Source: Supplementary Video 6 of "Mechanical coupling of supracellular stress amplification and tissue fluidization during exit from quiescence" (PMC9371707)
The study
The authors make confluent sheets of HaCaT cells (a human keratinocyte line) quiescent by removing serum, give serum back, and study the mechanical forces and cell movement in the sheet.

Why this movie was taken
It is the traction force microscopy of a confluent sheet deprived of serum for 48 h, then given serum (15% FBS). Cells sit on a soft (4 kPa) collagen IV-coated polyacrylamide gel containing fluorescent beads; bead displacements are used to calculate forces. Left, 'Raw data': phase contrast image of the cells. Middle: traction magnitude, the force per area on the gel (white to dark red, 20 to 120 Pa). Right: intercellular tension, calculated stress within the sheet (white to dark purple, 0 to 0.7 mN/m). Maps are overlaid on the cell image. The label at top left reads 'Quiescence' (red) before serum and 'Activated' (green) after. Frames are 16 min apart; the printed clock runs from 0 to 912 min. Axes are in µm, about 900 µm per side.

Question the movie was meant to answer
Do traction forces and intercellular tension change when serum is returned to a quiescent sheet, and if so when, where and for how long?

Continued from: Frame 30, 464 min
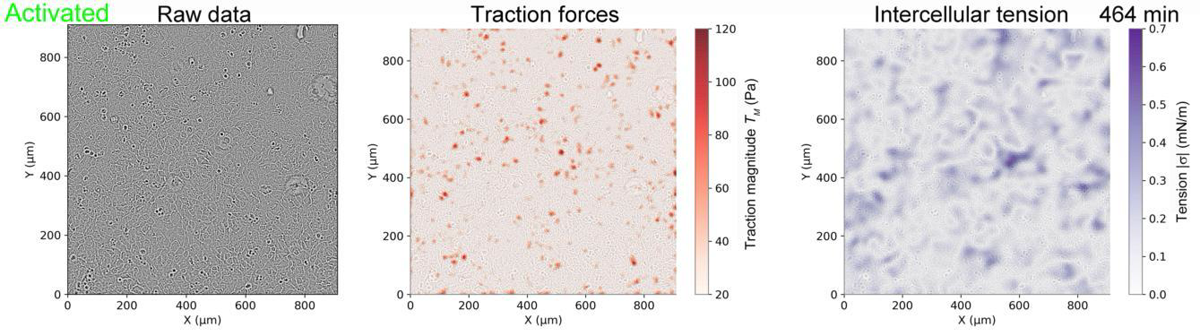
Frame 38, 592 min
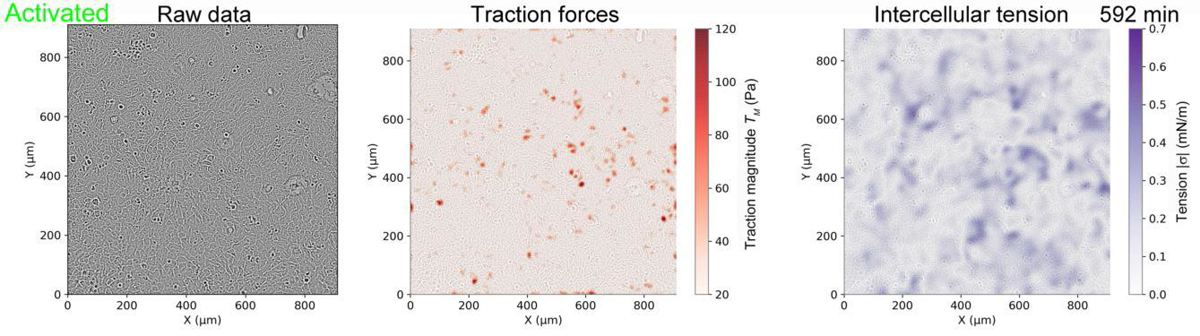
The sheet becomes collectively migratory while its pull on the gel nearly disappears. From 480 to 592 min the cells speed up from about 11 to 20–22 µm/h, and their directions, poorly matched at first, become largely shared. Ring-shaped marks stay in place while the cell texture slides past, so this is movement over the gel. Much of one side of the sheet streams toward the lower margin at up to about 30 µm/h, whereas cells near the opposite upper corner move slowly the other way, so the layer shears mid-sheet.

Traction above 40 Pa covers only about 1–2.5% of the field. By 592 min, 528 min after the response was first seen, many remaining strong pulls lie in a mid-sheet cluster near this shearing zone. Tension persists better. The mid-sheet group of 464 min lasts to about 528 min, then breaks up. Another group appears at 512 min, strengthens by 528–544 min into a chain roughly 200–300 µm long, and remains partly recognisable at 592 min, when peaks are near 0.4 mN/m.

The cells probably align and slide with weak or short-lived grips, while junctions pass modest load along the stream. In earlier work, serum-triggered HaCaT sheet migration required EGFR signalling (PMC6131553), so this may be a later programme than the first contraction.

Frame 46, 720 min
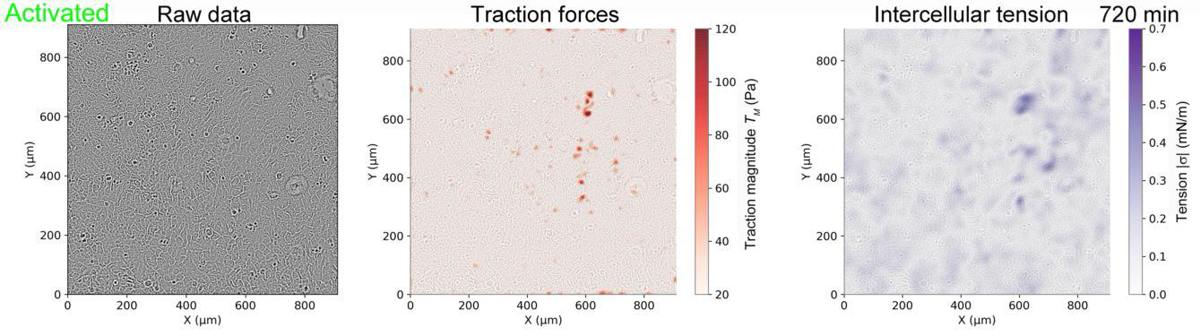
The sheet migrates as one while its traction shrinks to a narrow mid-sheet strip. From 608 to 720 min the cells speed up from about 23 to 27 µm/h and their directions become nearly uniform, toward the lower margin and slightly sideways. Traction elsewhere fades mostly by 640 min, and at 720 min, 656 min after the response was first seen, less than 1% of the field exceeds 40 Pa, as before serum. A few spots in the strip still reach 80–120 Pa.

The strip lies where flow is uneven. Cells on one side stream at about 30 µm/h, while through the middle of the field those in and beyond the strip advance at roughly 10–20 µm/h. Cells there may be pulling harder because faster neighbours run into or shear past them, although stronger adhesion or a local gel or bead-tracking fault could also favour one place.

Tension follows the strip. The long interior chain is lost by 640 min. Compact groups in the strip tighten to about 0.5–0.6 mN/m at 656–688 min, then most weaken, leaving patches near 0.3–0.5 beside the strong pulls at 720 min. Contractility has thus faded without stopping motion, and the layer shows no gaps.

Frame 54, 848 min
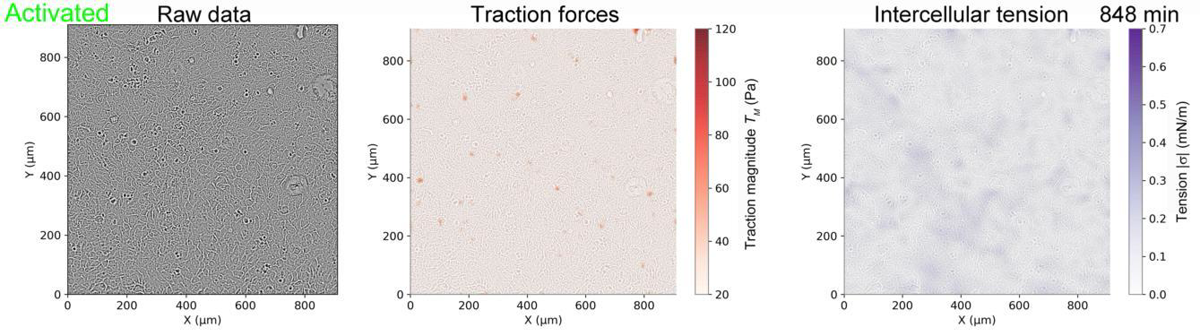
The last strip of strong pulling disappears as the whole sheet comes to move together. Cell speed rises from about 28 µm/h at 736 min to about 35 µm/h at 848 min, with directions almost uniform. The slower side of the field catches up by about 768–800 min, so the uneven flow around the strip largely evens out.

At 736 min two compact groups in the strip reach about 0.5 mN/m beside pulls of 80–120 Pa, and weaker groups appear across the interior. By 768 min nearly all these peaks are gone. A few strip spots pull on through 784–800 min with little shared tension, then weaken. At 848 min, 784 min after the response was first seen, only sparse interior spots of roughly 40–70 Pa remain, and most tension lies below about 0.2 mN/m, close to the level before serum.

One long-lived strip spot stays within about 15 µm on the gel while the surrounding cells advance roughly 40–50 µm. The pull there therefore belongs to a place, perhaps held by an anchored cell or by successive cells as they pass; its fading makes a permanent gel defect less likely. The sheet ends this interval with low force but fast motion, so it is mechanically quiet without being at rest.

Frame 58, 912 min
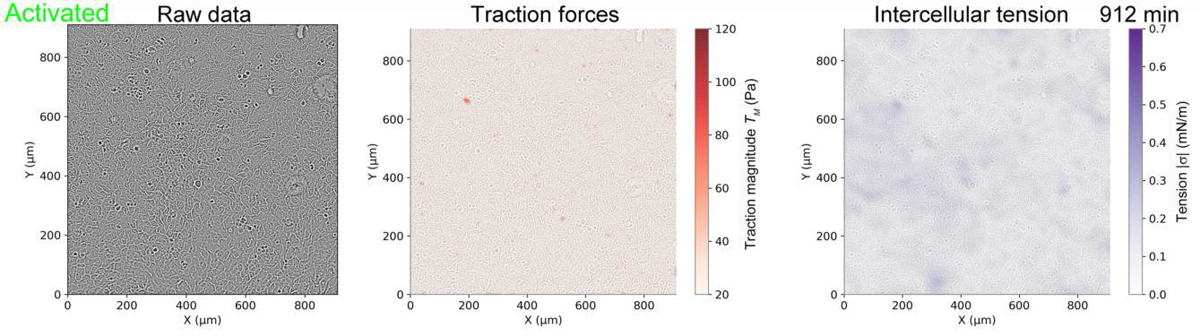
The sheet keeps migrating fast and in one direction to the end of the record, although it hardly pulls on the gel. From 864 to 912 min the cells advance toward the lower margin at about 31 µm/h with nearly identical headings, close to the peak of about 37 µm/h, between 8 and 16 h after serum, reported for HaCaT sheets (PMC6131553). Most of the field stays below about 20 Pa. A pair of spots near the upper margin exceeds 80 Pa at 880 min and then fades, without recruiting neighbours. One interior spot pulls throughout and is near 55 Pa at 912 min, beside a small tension spot of roughly 0.2–0.3 mN/m. It stays in place while cells around it pass, so it may mark an anchored cell or a sticky site. Elsewhere tension stays diffuse, mostly below about 0.2 mN/m.

Serum therefore switched on force across the sheet within 16 min, the force decayed patchily over about 12 h, and collective migration grew as it fell. Low traction here does not mean a return to quiescence: before serum the same low force went with cells that barely moved. The migrating cells probably balance their pulls or grip only briefly, but adhesions are not imaged.

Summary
Keratinocytes in this sheet pull on the gel through myosin and integrin adhesions, and their junctions pass unbalanced pull to neighbours as tension. From 0 to 48 min the serum-deprived sheet was nearly force-free and still. By 64 min, the first Activated frame, most of the field was contracting, many cells at 80–120 Pa, and tension reached about 0.7 mN/m in local groups. So fast a start suggests that existing machinery was switched on, perhaps through Rho–ROCK.

The area pulling above 40 Pa peaked at about 35% at 96 min, stayed near 30% until 208 min, then fell to 11% by 304 and 4% by 416 min. As force faded, the sheet began to move. Cell speed was at most about 3 µm/h, undirected, until about 320 min, then rose to 8 µm/h by 464, 20–22 by 592 and about 35 by 848 min, with headings almost uniform. The sheet travelled roughly 150 µm. It ended with as little force as before serum, but migrating.

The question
Yes: both change, and the movie shows when and for how long clearly, but where only partly. Traction and tension rise between 48 and 64 min, across the field with no spreading front. Tension is patchy, in groups mostly several cells wide. Strong traction lasts about 2.5–3 h and decays unevenly over about 12 h. Weaker tension persists to about 740 min, while migration builds. Compare 0, 96, 256, 416, 592 and 912 min.

Cause is less certain. This is one field without a serum-free medium-change control, and the cell image changes abruptly at addition, so a focus change could affect bead tracking. Hours of sustained, slowly fading traction argue against a brief jolt. Stress near the field's margins is less reliable (PMC3585344), and pull direction is not shown.

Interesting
1. Force comes first and fast movement later, on little traction. Cells may align and need less net pull, or grip more briefly. I am sure of the order here, less of the cause. In earlier work HaCaT migration after serum needed EGFR (PMC6131553), so contraction and migration may use different signals. Test: block ROCK or EGFR separately and measure traction and cell tracks together.

2. A mid-sheet strip kept pulling until about 740–800 min. It lay near the boundary between fast and slow streams and faded when both sides moved together, and a long-lived spot stayed on the gel while cells passed. Shear between streams, anchored cells or a sticky site could explain it; seen once. Test: traction vectors with tracked nuclei in several fields, then image the bare gel.

3. Tension can change without matching traction. At 272, 368, 400 and 464 min nearly the whole tension map was redrawn in one frame while traction spots mostly stayed put. Neighbours may realign their pulls, but the stress calculation could contribute. I am sure of the mismatch, not of its cause. Test: recompute stress with other edge conditions and image myosin and E-cadherin at shorter intervals.

